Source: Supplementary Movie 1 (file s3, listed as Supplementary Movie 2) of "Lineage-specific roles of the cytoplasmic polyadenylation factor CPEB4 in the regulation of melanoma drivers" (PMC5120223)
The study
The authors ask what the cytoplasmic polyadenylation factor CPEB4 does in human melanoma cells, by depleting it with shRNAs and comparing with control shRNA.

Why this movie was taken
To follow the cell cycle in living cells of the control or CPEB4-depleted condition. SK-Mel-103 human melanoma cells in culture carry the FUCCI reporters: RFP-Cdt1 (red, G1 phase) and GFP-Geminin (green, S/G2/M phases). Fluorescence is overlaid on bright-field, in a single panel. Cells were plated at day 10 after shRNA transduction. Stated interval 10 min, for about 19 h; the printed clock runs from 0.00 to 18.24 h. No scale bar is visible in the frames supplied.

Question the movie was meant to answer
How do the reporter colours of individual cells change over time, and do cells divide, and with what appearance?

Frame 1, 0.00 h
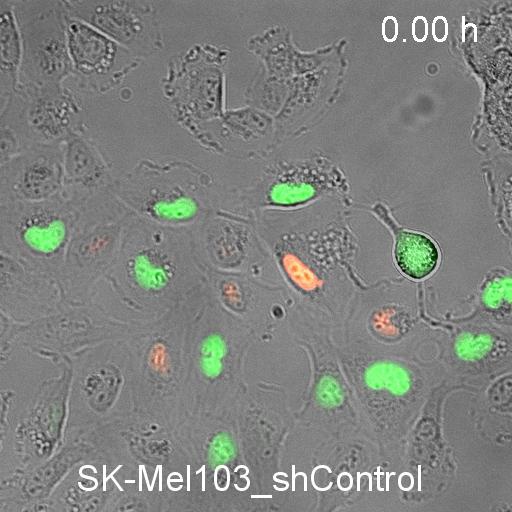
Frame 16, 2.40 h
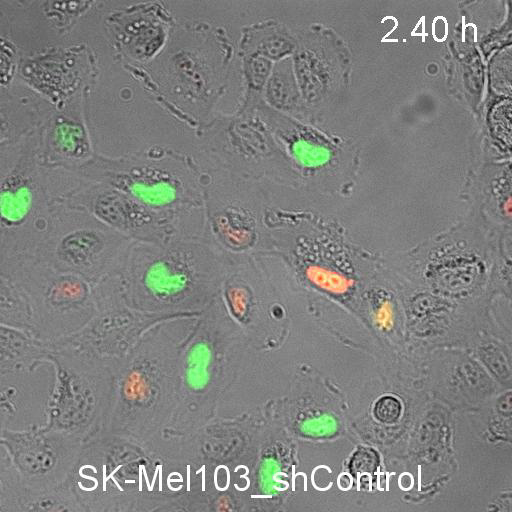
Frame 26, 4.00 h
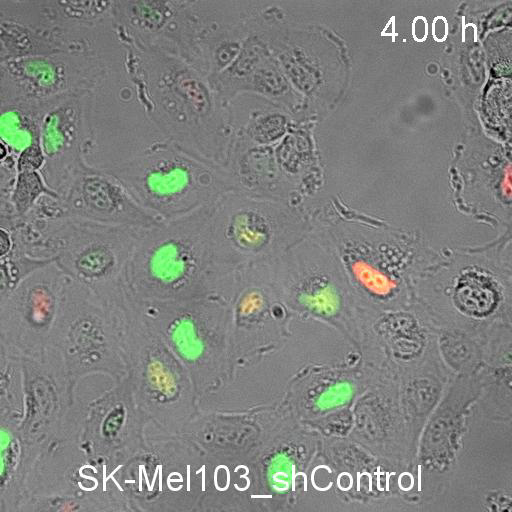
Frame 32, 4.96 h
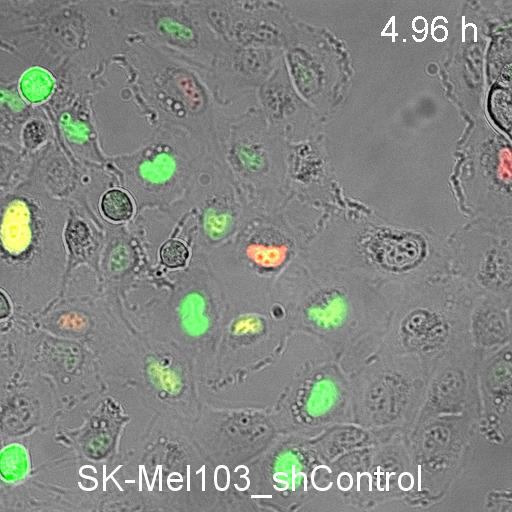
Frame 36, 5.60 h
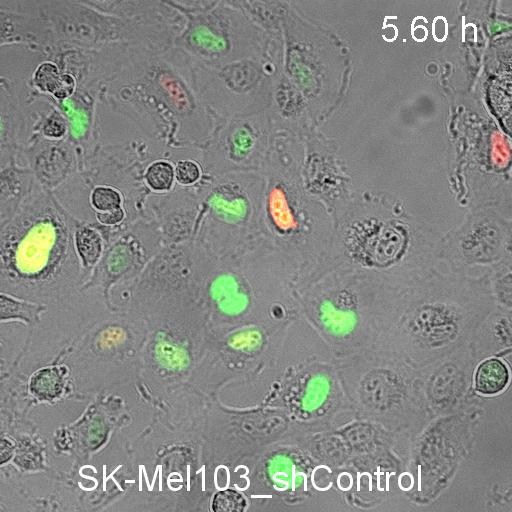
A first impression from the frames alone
Three cells appear traceable from Cdt1-positive G1 through G1/S to division. Seen, by position across the sampled frames: the cell beside the first mitotic cell is Cdt1-positive at 0 h, double-positive by about 2.1 h, then Geminin-positive, and divides at about 12.6 h. A second central cell is double-positive by about 3.5 h and seems to be the one leaving mitosis at about 12.6 h. A third, double-positive by about 3 h, seems to migrate with a tapered nucleus and divides at about 14.2 h. Inference: first double signal to division takes roughly 9-11 h. The earlier summary did not join these segments. They nearly complete the sequence the movie was made to show, missing only Cdt1 return in daughters.

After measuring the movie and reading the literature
Three melanoma cells followed from G1 to division
In the control movie, three of the six cells that start red can be followed without losing their identity as they turn yellow, then green, and divide about 9.5 to 11.5 hours after green first appears, which is what this cell-cycle reporter is built to show.

The limits come first. Six nuclei are red at the start of this control movie. Three, the ones the first reader named, can be followed to division. Two others turn double-positive but leave the field, and one stays red until it leaves. The times below therefore describe three selected cells. No DNA-synthesis marker was imaged, so equating them with S, G2 and M is inference.

For the three cells the observation is correct. Green rises at frames 14, 22 and 20 (2.1, 3.4 and 3.0 h), overtakes red within 3-4 frames, and red reaches background at frames 42, 39 and 45. The cells round and give two dark daughters at frames 80, 80 and 90. Onset to division is 10.6, 9.3 and 11.2 h on the printed clock, or 11.0, 9.7 and 11.7 h at the 10 min per frame that the paper states and its figure fits. The claimed 9-11 h is about right, a little short for the third.

The refutation test was an identity swap at 9-10 h. Frame by frame, the notched first nucleus and the tapered third nucleus pass without merging and keep their shapes. Earlier, the third touches a dividing neighbour; that cell leaves two dark daughters while the tracked nucleus stays green. An unsupervised tracker did confuse nuclei at contacts, so identity rests partly on visual checking.

The explanation is ordinary cell-cycle progression as FUCCI shows it. The paper's caption says so, and Figure 4a shows the second of these cells turning red to yellow for two hours, beside a different cell that divides. I found no joined single-cell trace or duration there, and the supplementary cell-cycle figure is population flow cytometry of other lines. Similar traces and durations are published for other lines.

Several results narrow the claim. Some control cells turn green with no visible red. A large control cell that enters yellow has not divided normally by the end. No red return was seen near the daughters for up to 5.6 h, but they were not tracked individually. In the CPEB4-depleted movie, one of two measured cells reaches rounding 9.0 h after onset and fails to divide normally; the other stays double-positive. This supports no comparison.

Verdict: real in three of three named cells, ordinary, of low interest.

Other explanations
1. Identity swap of A and D at 9-10 h: for, two green nuclei come close; against, shapes stay distinct and nuclei separate in every frame. About 2%. A swap would hardly change the range, since the onsets are 6 frames apart (inference).
2. Swap of D with the mitotic neighbour at frames 43-48: against, dark daughters appear beside the still-green nucleus. About 1%.
3. Yellow as bleed-through: red nuclei carry about 0.2-0.3 of their red value in green, which was subtracted; green rises while red falls in the same nucleus and the bright orange-red neighbour does not turn. About 1%.
4. Clock error: printed 0.16 h per frame against 0.167 h stated; a 4% shift only.

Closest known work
Nearest: PMC5120223 (source, opened): same movie; red-into-green conversion stated and 2 h of cell B shown. Left as new: only the joined traces and the times for 3 cells.
PMC9258891 FUCCItrack (opened, passages): same kind of trace from G1 to division in MDA-FUCCI2 breast cancer cells, 35 cells, median S/G2/M 25 h; different line, longer.
PMC7927118 CellMAPtracer (opened, passages): FUCCI phase durations, 48 RPE daughters; different line.
PMC4202296 (opened, passages): green-phase duration per HeLa-Fucci cell, control range < 15 h.
PMC8984298 (opened, passages): FUCCI melanoma WM793B, same reading of colours; no SK-Mel-103 timing.
A search for SK-MEL-103 with FUCCI returned no such paper.

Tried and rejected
A first tracker without anchors lost A at frames 7 and 61 and merged D into A at 61; it was replaced by anchored tracking checked by eye. Cells C and E were followed for a fourth and fifth sequence, but both leave the field. A nucleus turning green after the frame-23 division looked like a daughter with a very short G1; dense frames show a neighbour already beside the mitotic cell. Return of red: none seen around the daughters of A, B and D to frame 115, but daughters were not tracked one by one. Several colourless cells at the right turn green with no visible red first, so the full colour sequence is not visible in every control cell.

